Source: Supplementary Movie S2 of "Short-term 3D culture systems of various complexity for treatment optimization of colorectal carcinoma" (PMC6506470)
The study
The authors set up short-term 3D cultures of human colorectal cancer cell lines, alone or mixed with fibroblasts and endothelial cells, as a platform for testing drugs and drug combinations.

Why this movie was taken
It follows one untreated co-culture of SW620 (metastatic colorectal cancer) cells, seeded at 1000 cells/well in a round-bottom low-attachment well; the method adds 2.5% Matrigel to the medium. Cells were labelled with CellTracker dyes before mixing: SW620 tumour cells blue, CCD18co normal colon fibroblasts green (1:1 with tumour cells), ECRF24 immortalised endothelial cells red (5%). Colour shows which population a cell came from, not its activity or viability. Single fluorescence panel; each frame is a focus-stacked projection of a Z-stack, taken every 30 min for 24 h (clock at lower left). The bar in the frames is labelled 1000 µm; the legend says 200 µm, so use the printed label. Companion movies show HCT116 and DLD1 co-cultures.

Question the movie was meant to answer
Over the first day after seeding, how does the mixed culture's overall size and shape change, if at all, and where are the three cell types relative to one another?

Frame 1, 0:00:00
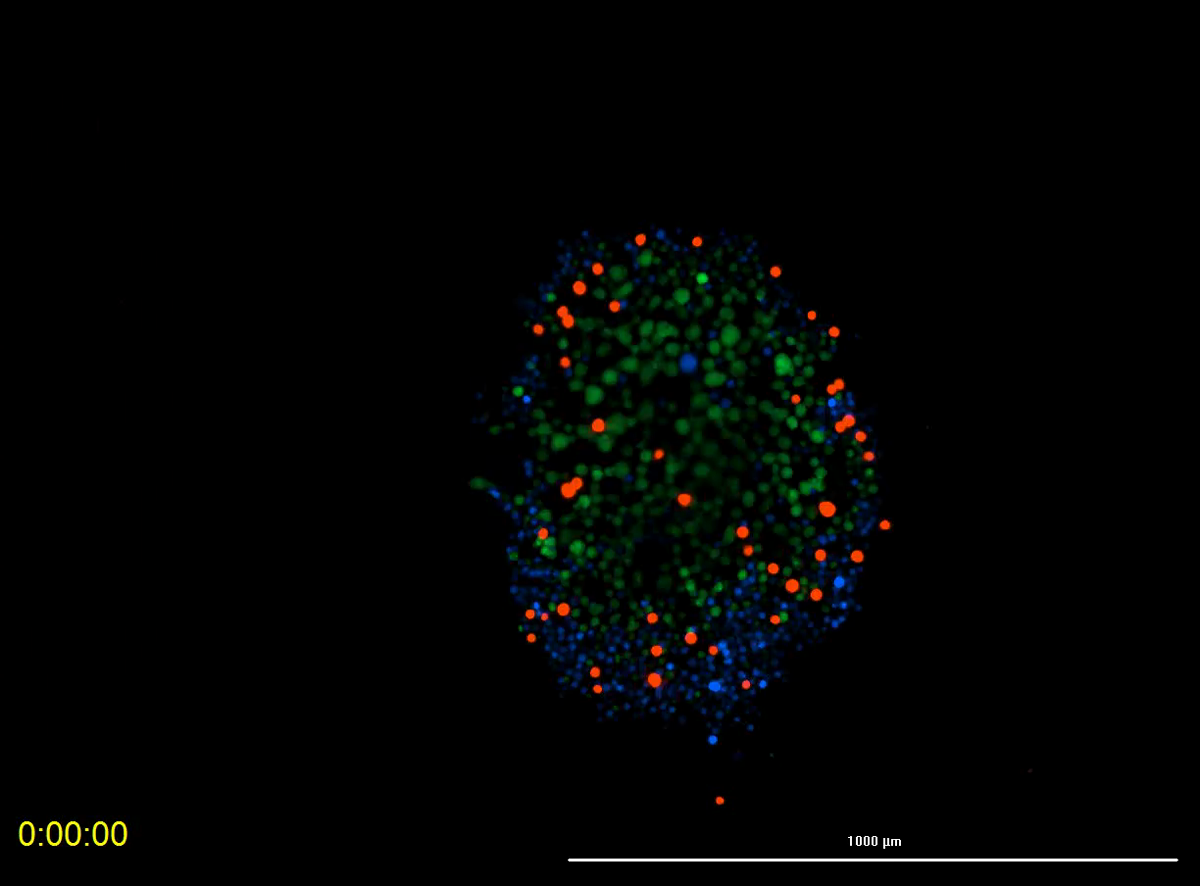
This co-culture puts three human cell populations together where they cannot spread on plastic, so they must hold on to each other or to the dilute Matrigel. SW620 cells come from a lymph-node metastasis and, in other work, form looser aggregates than HCT116 cells [PMC5773514]. CCD18co fibroblasts should carry contractile actomyosin and integrins that grip matrix; in ovarian cancer co-cultures, added fibroblasts turn loose tumour-cell aggregates compact [PMC11464915]. ECRF24 endothelial cells are a small minority that may join one another through VE-cadherin. The movie tests whether adhesive and contractile forces compact and sort the mixture within a day.

At the start, the cells have settled into a loose, roughly oval collection about 0.65 by 0.8 mm, probably gathered by gravity and the curved well floor. Nearly all are rounded and many are separated by gaps, so this is not yet a cohesive spheroid. The larger fibroblasts dominate the centre, while the smaller SW620 cells are most evident around the margin and crowd one end. About 50 endothelial cells lie mostly singly, in keeping with their 5% share, and roughly three quarters of them sit in the outer half, so they too start out peripheral. This uneven layout probably reflects settling rather than active sorting, and bright or overlying fibroblasts could hide central tumour or endothelial cells in the projection.

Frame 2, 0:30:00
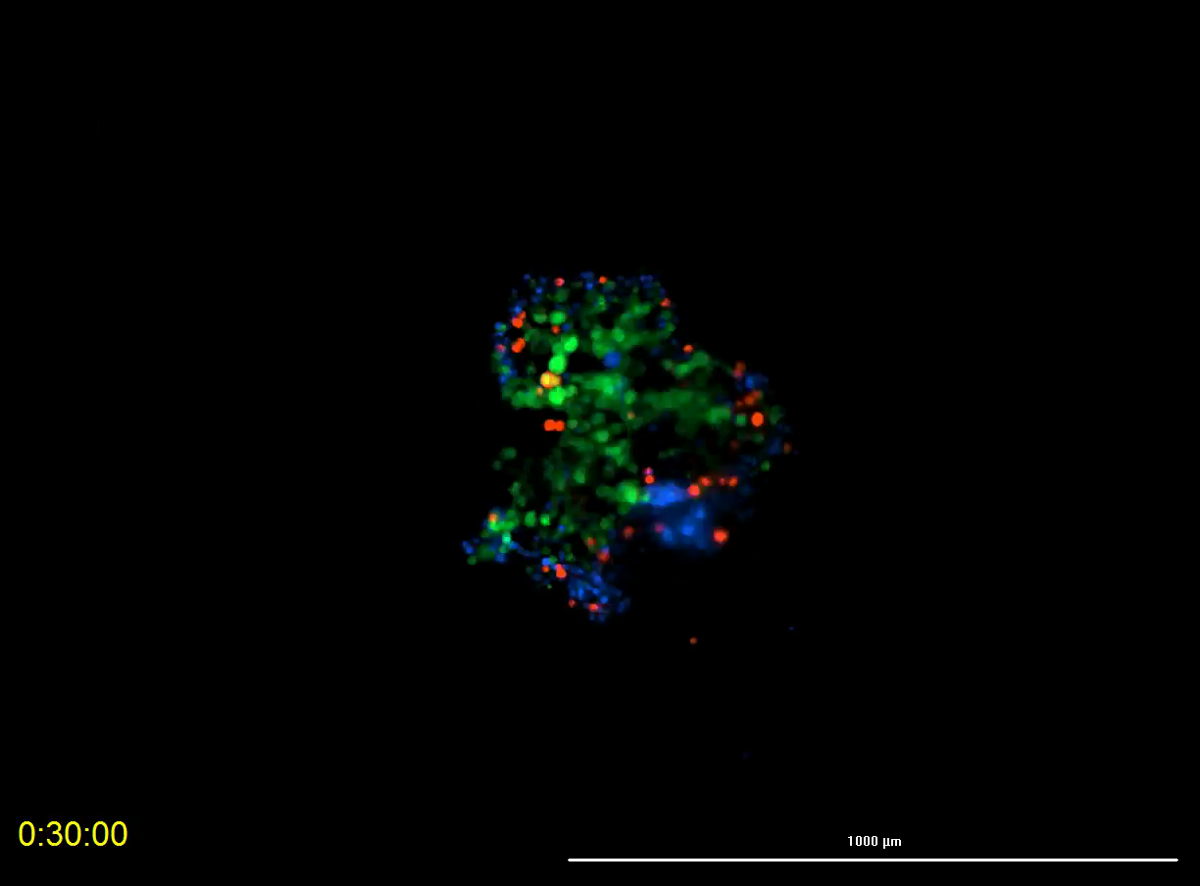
The mixture is pulling itself together quickly but unevenly: within 30 minutes its span drops from roughly 0.7 by 0.8 mm to about 0.55 by 0.55 mm, and the smooth oval becomes a lobed, gap-filled network. Fibroblasts that were separate, rounded cells now run together as connected bands through the middle, so they are probably the main source of tension, their actomyosin pulling on neighbours and on Matrigel strands.

The SW620 cells that were spread along one end now sit in two dense patches at that edge, with others still on the outer rim. They were probably drawn in or folded over with the margin, since sorting by their own adhesion should take longer. Endothelial cells remain scattered, mostly peripheral, some in short rows.

An apparently detached endothelial cell seems to have moved inward by over 200 µm, too fast for crawling. That suggests shrinking matrix, sliding down the curved well or fluid flow also contributes.

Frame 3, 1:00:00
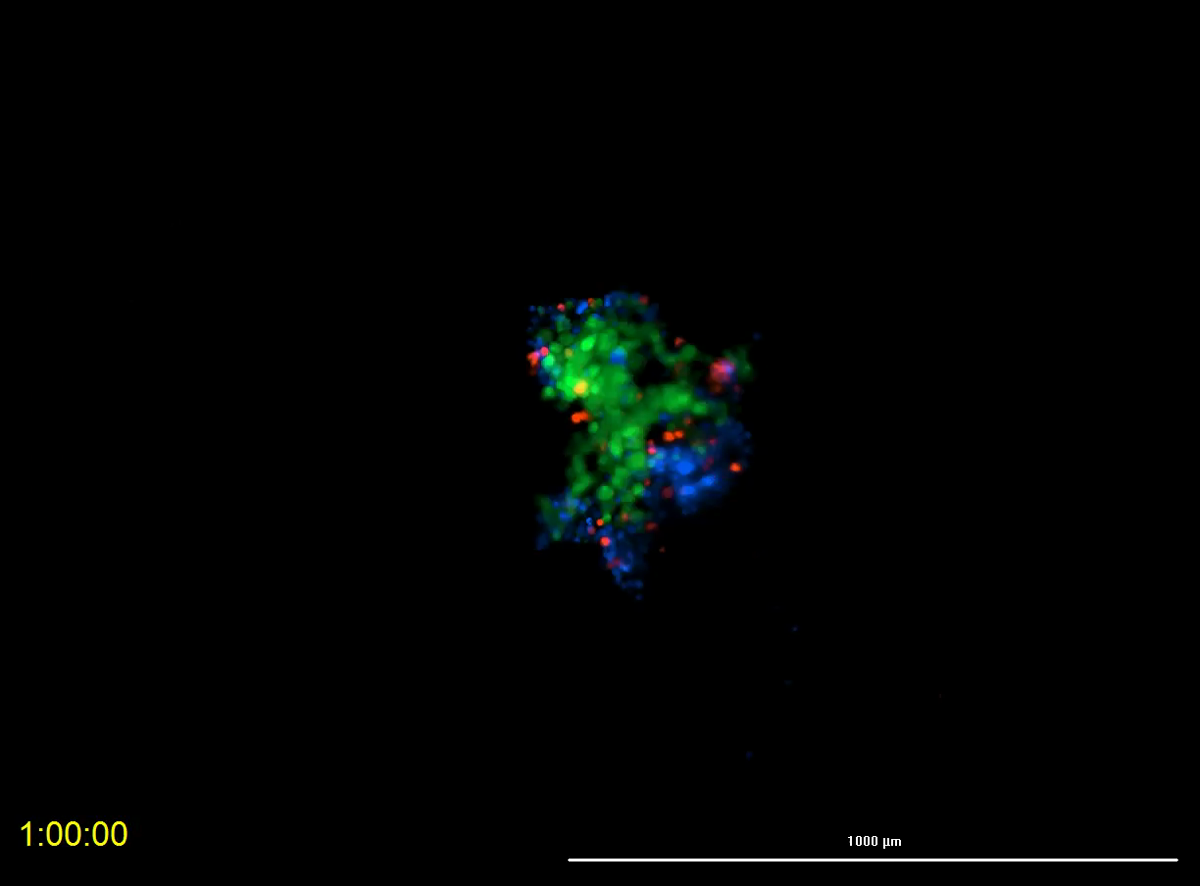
The fibroblasts are closing ranks into an almost continuous core, and the whole culture is tightening around them: its span falls from about 0.54 by 0.58 mm to 0.37 by 0.50 mm. Many gaps between fibroblasts have closed, though an opening remains between two of their arms. Their stronger signal probably reflects cells packing and stacking in depth.

Neighbours largely travel together. An endothelial pair and the bright fibroblast-associated spot beside it shift inward by about 50 µm, while a tumour cell embedded among the fibroblasts barely moves. This favours cells being carried by a contracting, connected mass, probably through fibroblast actomyosin, over independent crawling.

The SW620 cells stay in peripheral patches, the largest now pressed against the fibroblast core, so compaction has not mixed the populations. Endothelial cells mostly remain dispersed, but several on one outer lobe now overlap in a tight clump with tumour cells, probably gathered as that lobe contracted.

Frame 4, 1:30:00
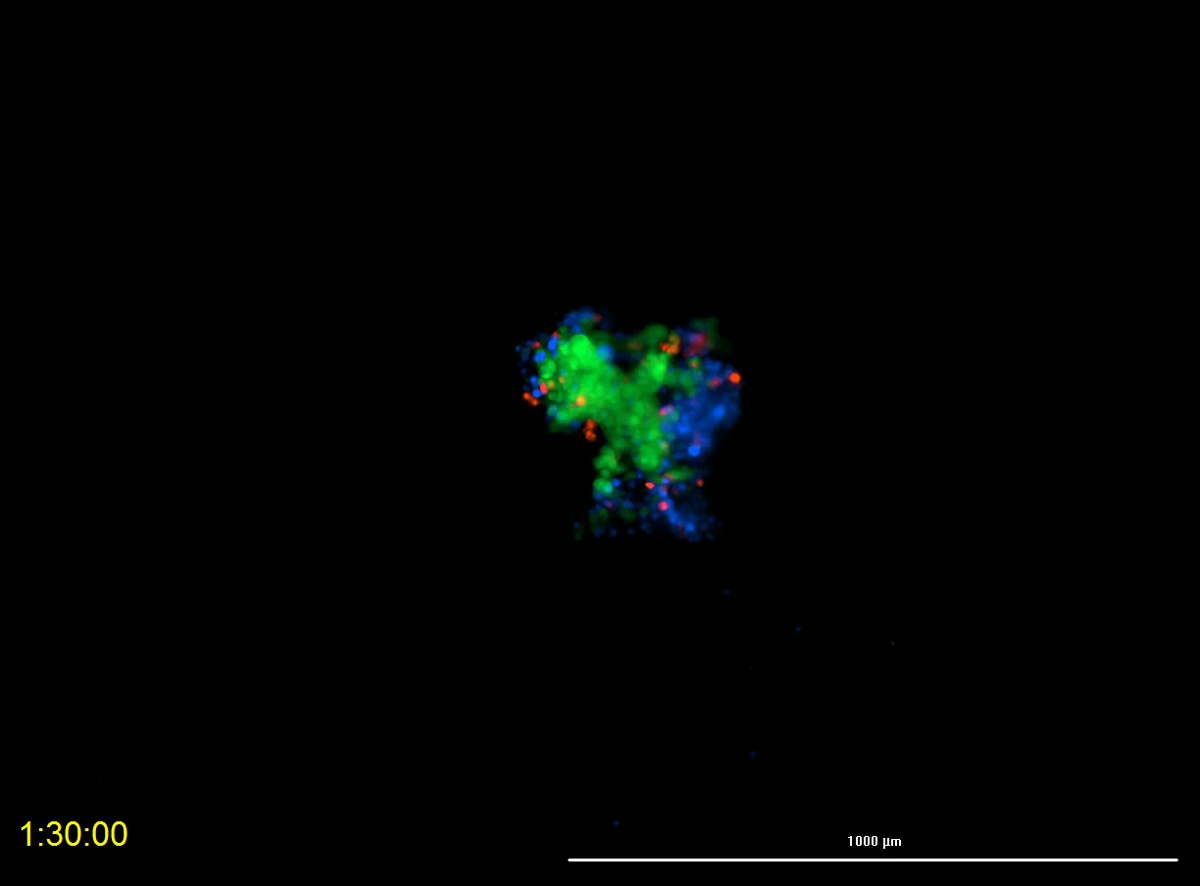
The culture is still contracting, and it now also turns as one connected body. Relative to a tumour cell embedded in the fibroblast core, an endothelial cell in the loose tail and another on the tumour-rich rim have both swung about 25-35° the same way and come roughly 10-20% closer. The tumour patch between them moves along too. Such shared motion shows that cell contacts or Matrigel now transmit force across the mass. Uneven fibroblast pulling may supply the turn, but fluid flow or sliding on the non-adhesive floor could also do so.

The overall span falls from about 0.37 by 0.50 mm to 0.37 by 0.38 mm, though rotation exaggerates this shortening. The fibroblast core grows denser as its arms draw together, and the gap between them narrows.

SW620 cells still flank this core as a large patch and a looser fringe, while endothelial cells remain mostly peripheral, singly or in small groups. Tightening therefore continues without visible mixing.

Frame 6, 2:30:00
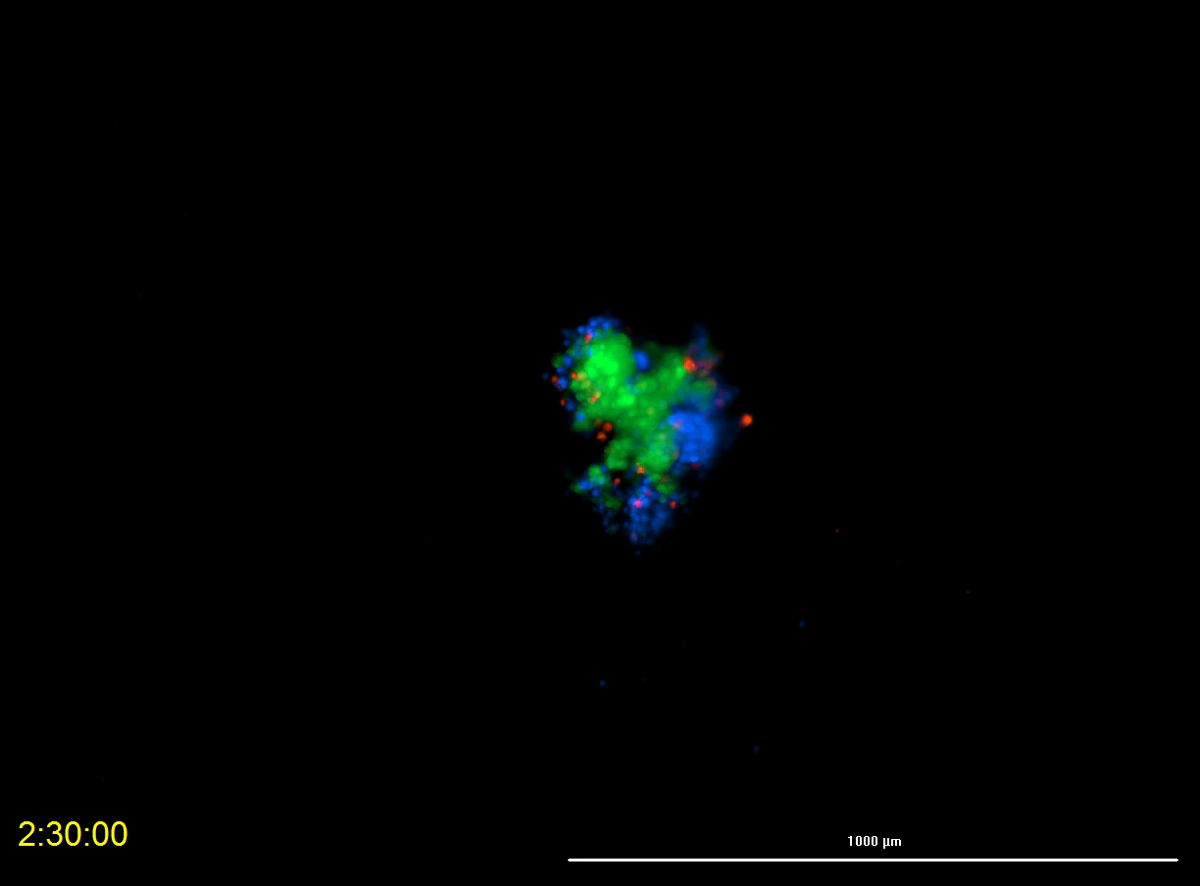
The fibroblast core has entered a slower phase of contraction: over the past hour the width narrows from about 0.37 to 0.34 mm while the length stays near 0.39 mm. The easy slack has probably been taken up, leaving fibroblasts to squeeze cells already in contact. Fibroblast arms merge, and the hole between the core and the large SW620 patch closes.

The turn does not continue but reverses. Relative to the same embedded tumour cell, endothelial cells in the tail, on the rim and beside the core all swing back by roughly 20°, the core itself by somewhat less, undoing part of the previous half-hour's rotation; the first two come about 10-15% closer. The mass therefore still moves as a connected body, and this rocking fits a shifting balance of pulls or elastic recoil better than a steady swirl of medium.

The SW620 patch changes most, drawing from a diffuse sheet into a dense, rounded knot against the fibroblasts. Tumour-cell adhesion, fibroblast compression or folding in depth could each explain this. The rim endothelial cell is left protruding, weakly attached at most. Two endothelial groups on the upper lobe draw together, probably carried by contraction rather than finding each other.

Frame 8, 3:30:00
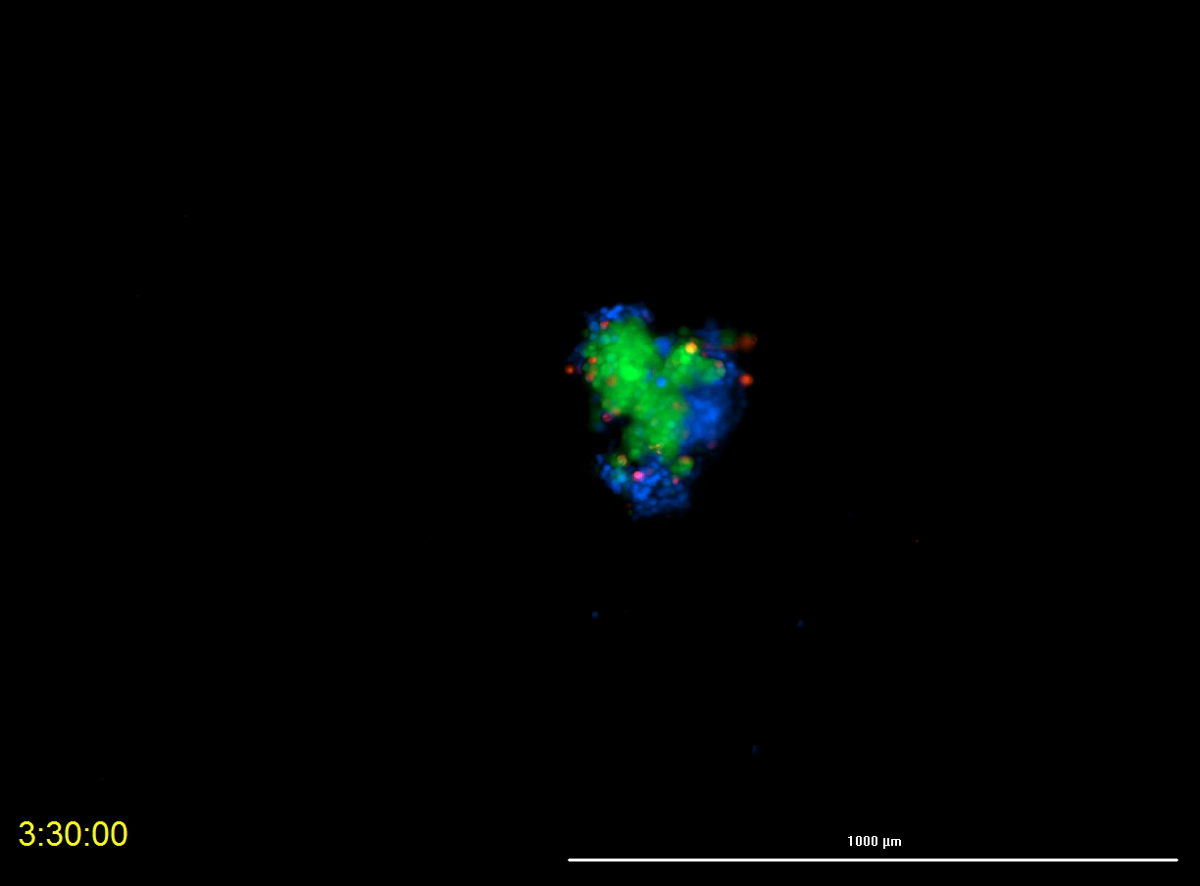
The culture is still tightening, but now mainly by drawing in its loose edges: its span falls from about 0.34 by 0.39 mm to 0.31 by 0.35 mm. The fibroblast core changes little, as expected if its cells are already closely packed while their actomyosin keeps reeling in the margin. The gap between core and tail narrows but persists.

Relative to a tumour cell near the notch between the fibroblast lobes, the tail endothelial cell comes about 7% closer and the rim cell about 25%, swinging slightly in opposite directions. Uneven deformation has therefore replaced the shared turn. The rim cell, which I called weakly attached, now lies against the SW620 patch, so it was probably tethered.

That patch spreads along the core's flank instead of rounding further, while tumour cells at the opposite pole gather into a tighter cap. The populations remain segregated. Endothelial and fibroblast signals overlap at one spot, probably through stacking.

One isolated tumour cell drifts about 110 µm inward while two others stay put, suggesting sliding or local flow, since crawling would be slower.

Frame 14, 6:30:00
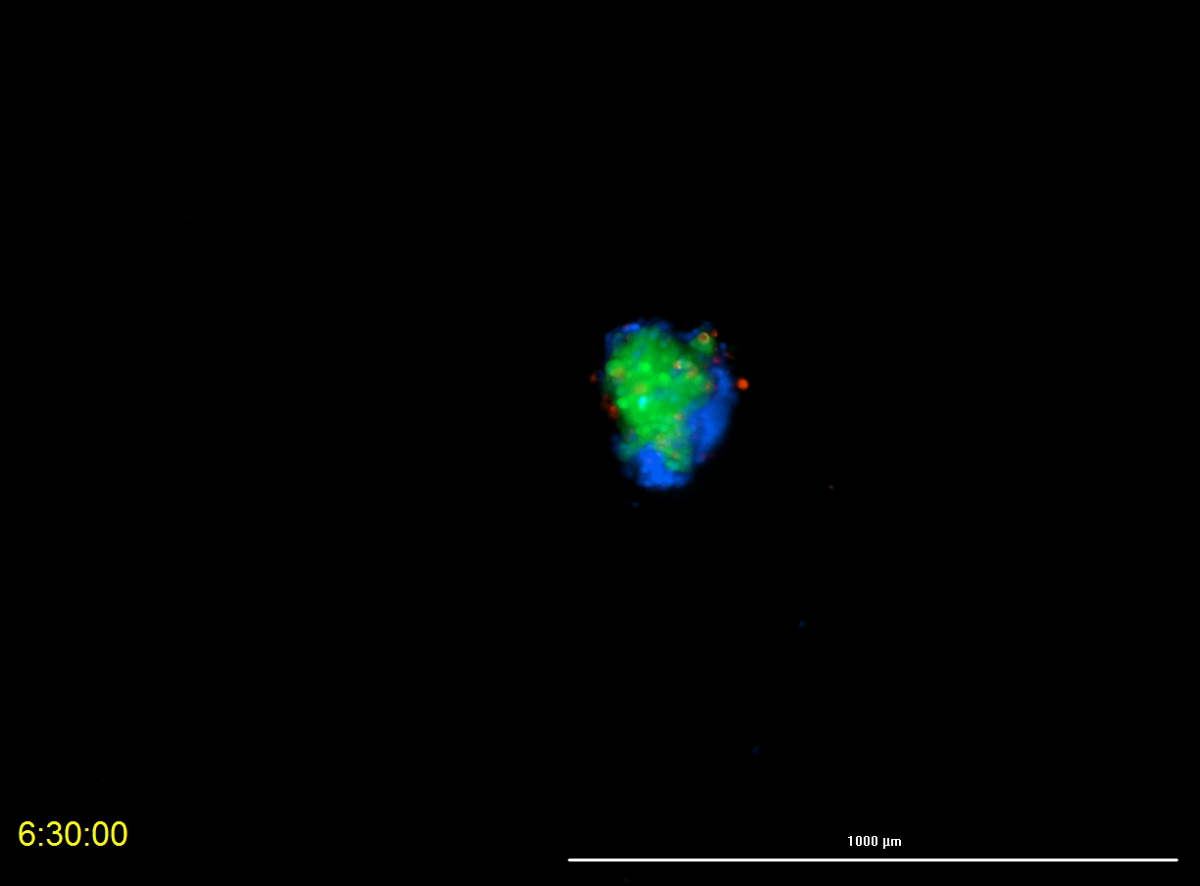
The aggregate has joined into a single compact microtissue: its span falls from about 0.31 by 0.35 mm to 0.26 by 0.28 mm. The shortening is gradual, about half of it done by 5:00 and nearly all by 6:00. The fibroblast arms merge across their notch first, then the gap to the tail closes by about 5:30, after which contraction slows, probably because packed cells resist further squeezing.

The tail's SW620 cells, previously distinguishable as grains, now form a dense cap against the fibroblasts. Fibroblast traction and tumour-cell adhesion could both contribute. The other large tumour patch flattens into a crescent along the core, so the populations remain segregated.

Endothelial cells on the upper lobe swing outward, then are drawn back, suggesting a flexible tether, while the rim cell still protrudes. Fewer others are distinct; they may be buried.

The drifting tumour cell advances another 190 µm, and a faint endothelial-labelled speck approaches from another side. Their convergence weakens my suggestion of local flow and favours pulling through Matrigel, although sliding remains possible.

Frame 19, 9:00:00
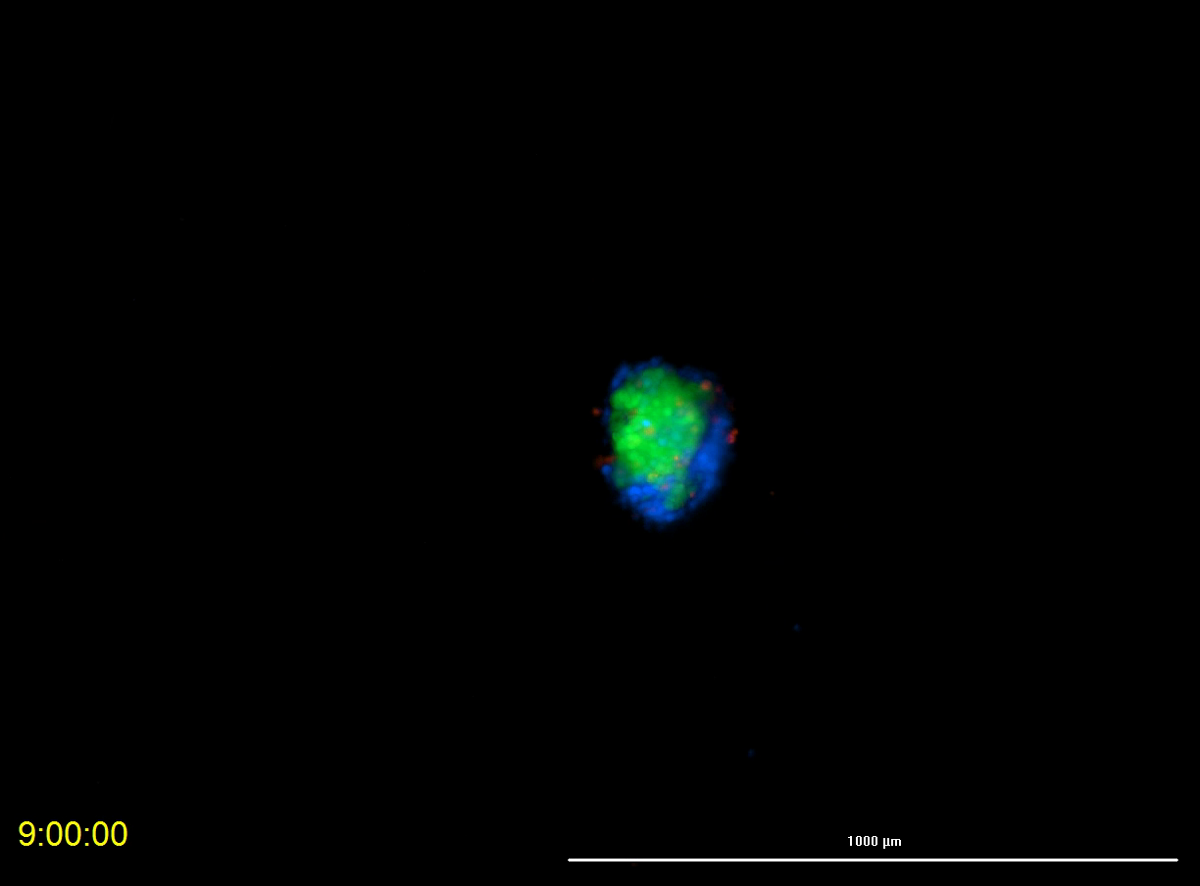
Contraction has nearly stalled, and the microtissue is now mostly rounding its surface. Its length holds near 0.28 mm while the width, including protruding cells, falls from about 0.26 to 0.23 mm. The fibroblast-containing upper lobe folds into the outline first, by about 8:00. The rim endothelial cell, protruding until then, next settles against the SW620 crescent and turns irregular, which could mean attachment or fragmentation.

The SW620 cap at the lower pole changes from a compact plug to a broader crescent, nearly meeting the flank patch. Tumour cells therefore form a more continuous rim around the fibroblasts, probably because the more contractile fibroblasts hold the centre, although slow turning in depth could contribute.

The whole body slides about 65 µm, mostly after 7:30, past two nearly stationary tumour cells. The endothelial-labelled speck still closes in and, after 7:30, shifts the same way as the aggregate, which favours a Matrigel tether, though local flow remains possible. The drifting tumour cell reaches the margin and is lost from view, probably incorporated.

